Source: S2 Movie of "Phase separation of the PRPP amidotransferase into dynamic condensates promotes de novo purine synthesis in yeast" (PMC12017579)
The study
The authors use live imaging, genetics, purified protein and simulations to ask how PRPP amidotransferase (Ade4 in Saccharomyces cerevisiae), the rate-limiting enzyme of de novo purine synthesis, is regulated in cells when purine bases outside the cell are present or absent.

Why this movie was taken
It is part of the basic description of where Ade4 is in living cells, and is a second example of the experiment in S1 Movie. The cells express Ade4 tagged with the monomeric green fluorescent protein mNeonGreen (Ade4-mNG). They were grown in medium with 0.02 mg/mL adenine and washed with medium lacking adenine at t = 0 min. There is one panel. The colours are not explained in the caption; magenta is probably Ade4-mNG and cyan probably the transmitted-light image showing cell outlines. Fluorescence is probably a maximum projection of 11 z-sections 0.5 µm apart, the paper's default. The printed clock runs from 3 to 59 min over 15 frames, about 4 min apart if evenly spaced. Scale bar 5 µm.

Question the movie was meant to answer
Does the distribution of Ade4-mNG inside the cells change after adenine is removed from the medium, and if so, how and when?

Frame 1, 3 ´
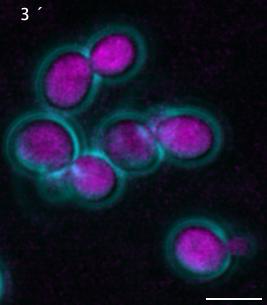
These budding yeast cells, three minutes after losing external adenine, still hold Ade4 spread through the cytoplasm, with no distinct bright assemblies. Ade4 catalyses the first committed step of de novo purine synthesis, using glutamine to convert PRPP into phosphoribosylamine. From other work, yeast supplied with adenine import it and join it to PRPP through the salvage enzyme Apt1, making AMP directly. The resulting purine nucleotides restrain Ade4 by feedback and lower expression of the ADE genes, sparing an ATP-costly pathway. Washing adenine away cuts off salvage from outside, so growing cells must rely increasingly on Ade4. The experiment asks whether the enzyme also changes its arrangement in the cell as that demand rises.

For now, Ade4-mNG forms a smooth haze in every clearly visible cell, including the small bud, whose weaker signal probably reflects its thinner cytoplasm. Some cells are dimmer or patchier, which could come from differences in expression, focal position or vacuoles that exclude the enzyme. The pattern fits dispersed Ade4, although projection and resolution could hide very small clusters. Three minutes may be too soon for internal purine pools to fall enough to trigger a response, but this movie does not measure those pools.

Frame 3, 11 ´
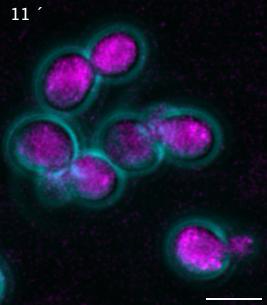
Ade4 is starting to gather into small assemblies, with much of the enzyme still dispersed. At 7 min the cytoplasm is only faintly grainier, and cells mock-washed with adenine in a companion movie from the same paper look equally so, which makes that sign uninformative. By 11 min the isolated budding mother has several bright specks, mostly near its periphery, and its bud looks granular too. A few spots also stand out in the rightmost and lowest cells of the cluster, while the dimmer cells remain largely diffuse. Mock-washed cells show no such spots at this time. The enzyme therefore begins to rearrange between 7 and 11 min, cell by cell rather than in step.

That speed points mainly to existing Ade4 molecules coming together, since new synthesis alone would brighten the haze without making spots. Falling purine nucleotides probably loosen a restraint on Ade4 self-association as salvage ends, but the movie cannot identify the signal. The monomeric tag makes tag-driven clumping less likely. The faintest grains could still be noise, so whether the spots persist and grow is the test.

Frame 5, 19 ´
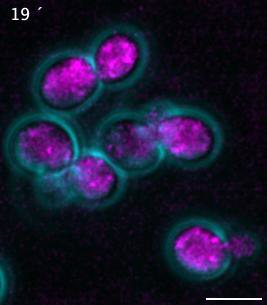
Ade4 assembly is spreading to more cells, which supports a real response rather than noise in one or two of them. In the upper joined pair, Ade4 in one cell breaks into several bright patches by 15 min, and its partner becomes clearly mottled by 19 min. The lowest cell of the cluster gains distinct spots by 15 min, and the two dim, previously smooth cells show a few specks by 19 min. The staggered onset probably reflects differences in purine reserves or demand. Ade4 level alone does not explain it, because the late partner started as the brightest cell.

The assemblies stay small and numerous, with much enzyme still dispersed between them. Their pattern differs at each time point, so no spot can be followed from frame to frame. In a companion movie from the same paper, particles already formed shift by about half a micrometre in one second, so four-minute sampling would scramble positions even if every particle lasted. The graininess noted earlier in the small bud has not persisted: its Ade4 now looks mostly diffuse, apart from a spot near the neck, so that sign was weak.

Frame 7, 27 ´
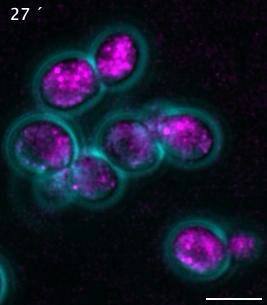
Ade4 is now concentrated in sharper, better separated particles, and every large cell in view has shown at least one clear spot by 23 min. In the upper pair, the larger cell goes from irregular bright patches at 23 min to many distinct round spots at 27 min, while its partner still holds broader clumps. In the lowest cell of the cluster, a few compact spots stand out against a weaker haze. That cell loses about a third of its whole signal in this interval, so its dimmer haze cannot be read simply as enzyme feeding the spots; a change in focus or position is at least as likely.

The dim middle cell shows one strong spot at 23 min that is gone at 27 min, when its neighbour has a bright spot near their contact. Since such particles can cross much of a cell within seconds, the first spot may simply have moved or passed out of view, or it may have dissolved or split. Transfer between cells is unlikely because walls separate them. The small bud is granular again and brighter, so it may be joining the response after all. Clustering could concentrate Ade4's activity as purine demand rises, but this movie measures only location.

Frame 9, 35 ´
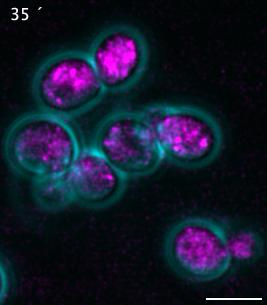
Ade4 remains in assemblies whose arrangement is different in every frame. In the larger cell of the upper pair, the many small spots give way to a few larger round ones at 31 min, then to crowded bright patches by 35 min. In the rightmost clustered cell, the reverse happens: broad patches at 31 min resolve into several round spots by 35 min. Fusion and dispersal could produce these patterns, but so could lasting particles that roam the cytoplasm and overlap in the projection by chance. A companion movie shows such roaming on a scale of seconds, so the snapshots do not require remodelling.

The isolated mother loses its brightest spots and now holds finely granular Ade4, although it stays grainier than at the start, so it has not gone back to fully dispersed enzyme. Cells therefore still respond unevenly. In the larger upper cell and the dim middle cell, Ade4 now surrounds a dark region, possibly a vacuole, which would confine the assemblies to the remaining cytoplasm.

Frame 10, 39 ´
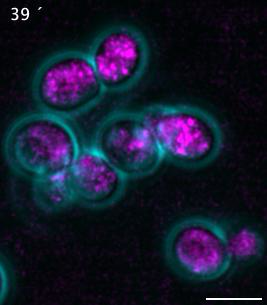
Ade4 is still in the assembled state, and its particles again occupy new places in each cell. In the larger cell of the upper pair, the crowded patches give way to many small spots spread over most of the cytoplasm, while its partner shows distinct round spots in place of broad patches. The rightmost clustered cell goes the other way, from separate spots to a crowded bright mass. That cell's whole signal also rises by about a fifth, so some of the crowding may come from how it sits in the imaged volume. With particles that roam within seconds, such opposite changes in neighbours need no separate biochemical cause.

In the dim middle cell, a bright patch now occupies the region that was dark at 35 min, and Ade4 spots also fill much of the dark area in the larger upper cell. My vacuole reading is therefore weaker, unless those vacuoles moved or changed shape.

The isolated mother stays finely granular with a dimmer centre, and its bud is mostly diffuse. The mother is still grainier than at the start, so partial loss of assembly is possible, but defocus could also blur the spots.

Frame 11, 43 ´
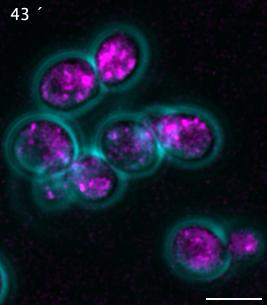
Ade4 stays assembled forty minutes into adenine withdrawal, with its particles in yet another arrangement. In the rightmost clustered cell, the central mass has gone, leaving a weak haze there while bright spots line one edge and crowd the side facing its neighbour. The dim middle cell loses its strong patch and keeps scattered faint specks. In the larger upper cell, by contrast, one large spot now dominates near its partner, and the lowest large cell of the cluster gathers Ade4 into compact spots in one half. Even the faint cell beside it shows a small bright group, so weak overall signal does not preclude assembly.

Gain in some cells alongside loss in others argues against bleaching or a shared focus change as the main cause. Rapid particle movement alone could explain it; meeting, fusing and falling apart may also contribute, but four-minute gaps hide those steps.

The isolated mother stays finely granular, but its bud has a bright spot away from the neck. Assembly is therefore still possible in that pair.

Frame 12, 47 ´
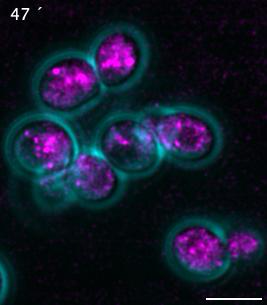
The large leftmost cell of the cluster, which already carried several small spots, now holds a tight, brighter group of round ones. They lie beside a dark region present at 43 and 47 min, probably a vacuole that leaves them less cytoplasm to occupy. Its lowest neighbour does the opposite, showing a grainy haze in place of compact spots, and the rightmost cell trades its bright crowd for small spots around a darker centre. The dim middle cell has a strong pair of spots that stand out as sharply from its haze as those in brighter cells. Chance gathering of fast-moving particles could give these differences between neighbours, so they need not mean that each cell's purine state has changed.

The isolated mother has distinct spots throughout again, and its bud has several small grains in place of one bright spot. The mother's smoother interval was therefore temporary and does not show a lasting relief of purine shortage; particle motion or focus could explain it. Ade4 still shows no sustained return to the dispersed state.

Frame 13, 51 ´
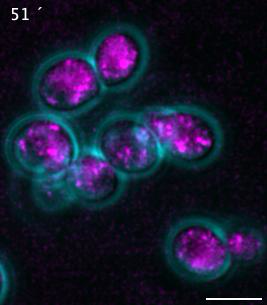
Ade4 stays assembled while its particles change place across each cell's cytoplasm. In the large leftmost cell, the tight group of spots has given way to one large patch and others at the rim, including one on the far side of the dark region; a vacuole bordered by thin cytoplasm would allow that. In the dim middle cell, the strong pair of spots is gone and several small ones occupy the half that was dark, so that darkness did not mark a lasting vacuole.

The rightmost cell now has larger patches, some across its formerly dark centre, and its lowest neighbour regains bright spots on one side, so its loss at 47 min was brief. In the upper pair, sharp spots give way to broader patches. In a companion movie of established particles, about half have no counterpart within half a micrometre one second later, so four minutes is ample for them to mix through a yeast cell. Movement may therefore explain nearly all of this without dissolution, and larger patches may be several particles overlapping rather than merged ones.

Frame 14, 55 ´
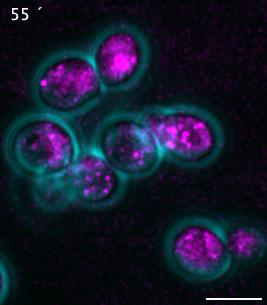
Ade4 stands out as sharply isolated particles in several cells, while others hold it in broad masses or fine grains. The lowest large cell of the cluster has separate round spots in place of its one-sided patches, several of them in the half that was dark, and the dim middle cell holds one compact spot where it had a loose group. The larger upper cell has a single bright particle at its edge away from its partner, with the rest of its Ade4 hazier. These particles appear about 0.5–0.7 µm across, not far above the resolution limit, so their roundness cannot show whether they are liquid-like.

The partner instead concentrates Ade4 in one large bright mass, which could be fused assemblies or many overlapping in the projection. The leftmost cell loses its rim patches and keeps Ade4 mainly on one side of a dark region, again probably a vacuole. The isolated bud loses its bright spot but stays grainy. Nearly an hour after adenine removal, Ade4 remains assembled, probably because purine demand persists.

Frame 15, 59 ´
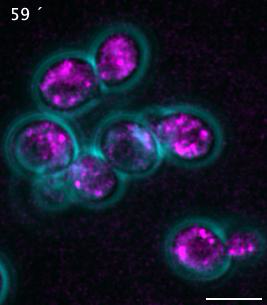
Ade4 is still assembled an hour after adenine withdrawal, and the isolated mother and bud show it clearly. The mother's grains give way to bright spots and patches around a dimmer centre, and the bud holds several distinct spots. The bud's total Ade4 is now roughly two and a half times its level at 3 min, so it has filled with enzyme as it grew while carrying assemblies.

In the upper pair, smaller spots replace the partner's large bright mass within four minutes, which fits a loose gathering or overlap in the projection better than a stable fused body. The larger cell loses its lone edge particle and carries several patches around a dark area. The lowest large clustered cell swaps its scattered round spots for haze and a few bright spots at its edge, while the dim middle cell loses its compact spot.

Across the hour, Ade4 shifts from dispersed to many particles whose positions change between frames, starting by 11 min, while mock-washed cells in a companion movie stay largely diffuse. Total signal in the large cells does not rise consistently, so gathering of existing enzyme best explains the spots. This movie never shows the process reversing, but in another companion movie adding adenine disperses such particles within about ten minutes. Falling purine nucleotides are the probable trigger; whether assembly raises Ade4 activity remains untested here.

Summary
Ade4 catalyses the first committed step of purine synthesis. From other work, yeast given adenine salvage it into AMP, and ATP restrains Ade4 by feedback (PMC6430606). At 3 min after adenine removal, Ade4 is dispersed through the cytoplasm. Distinct spots appear in some cells by 11 min, more cells join by 15–19 min, and every large cell has shown clear spots by 23 min. At 27 min many hold sharp, separate particles among still-dispersed enzyme.

From then to 59 min Ade4 stays assembled, but its particles occupy new positions in every frame. The isolated mother becomes smoother around 35–43 min, though never as smooth as at 3 min, and regains distinct spots by 47 min. In a companion movie, particles move about half a micrometre in a second, so most differences between four-minute frames can come from movement and overlap in projection. Total Ade4 signal in the large cells does not rise consistently, which points to existing molecules gathering, probably as purine nucleotides fall. The movie measures neither nucleotides nor enzyme activity, so a benefit to synthesis remains a guess.

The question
Yes: Ade4 changes from a dispersed distribution to many small cytoplasmic assemblies after adenine removal. The movie answers "whether" clearly, as the 3 and 27 min frames show, and "when" fairly well: spots in some cells by 11 min, in every large cell by 23 min, and assembly persisting to 59 min. The faint graininess at 7 min is no stronger than in mock-washed cells. "How" is answered only partly, because the sampling cannot separate movement, fusion and dissolution. In the companion mock wash with adenine, cells stay largely diffuse apart from slight late graininess, so washing and imaging alone do not explain the spots. Another companion movie shows them dispersing within about ten minutes of adding adenine, which makes the change reversible.

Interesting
First, onset does not follow brightness. The isolated mother forms spots by 11 min, but the brightest cell, in the upper pair, waits until about 19 min, and the dim middle cell has spots by 23 min that stand out well above the mock-wash background. Purine reserves or demand may set the timing more than Ade4 level does. Confidence is moderate, with so few cells. Measuring Ade4-mNG level and a purine-nucleotide reporter in the same cells would test this.

Second, the isolated bud enlarges from about 2 to 3 µm long between 3 and 59 min, and its total Ade4 rises about two and a half times, while it holds spots at several times. Assembly is therefore compatible with growth and need not mark dormancy. I am fairly confident of the enlargement, less so of its link to Ade4. Comparing bud growth in cells whose Ade4 is active but cannot assemble would test whether assembly helps.

Third, Ade4 often surrounds a darker region, as in the mother at 59 min, but some dark regions later fill. Vacuoles may confine the particles, or the enzyme may simply be uneven there; confidence is low. A vacuole membrane marker with faster three-dimensional imaging would decide.

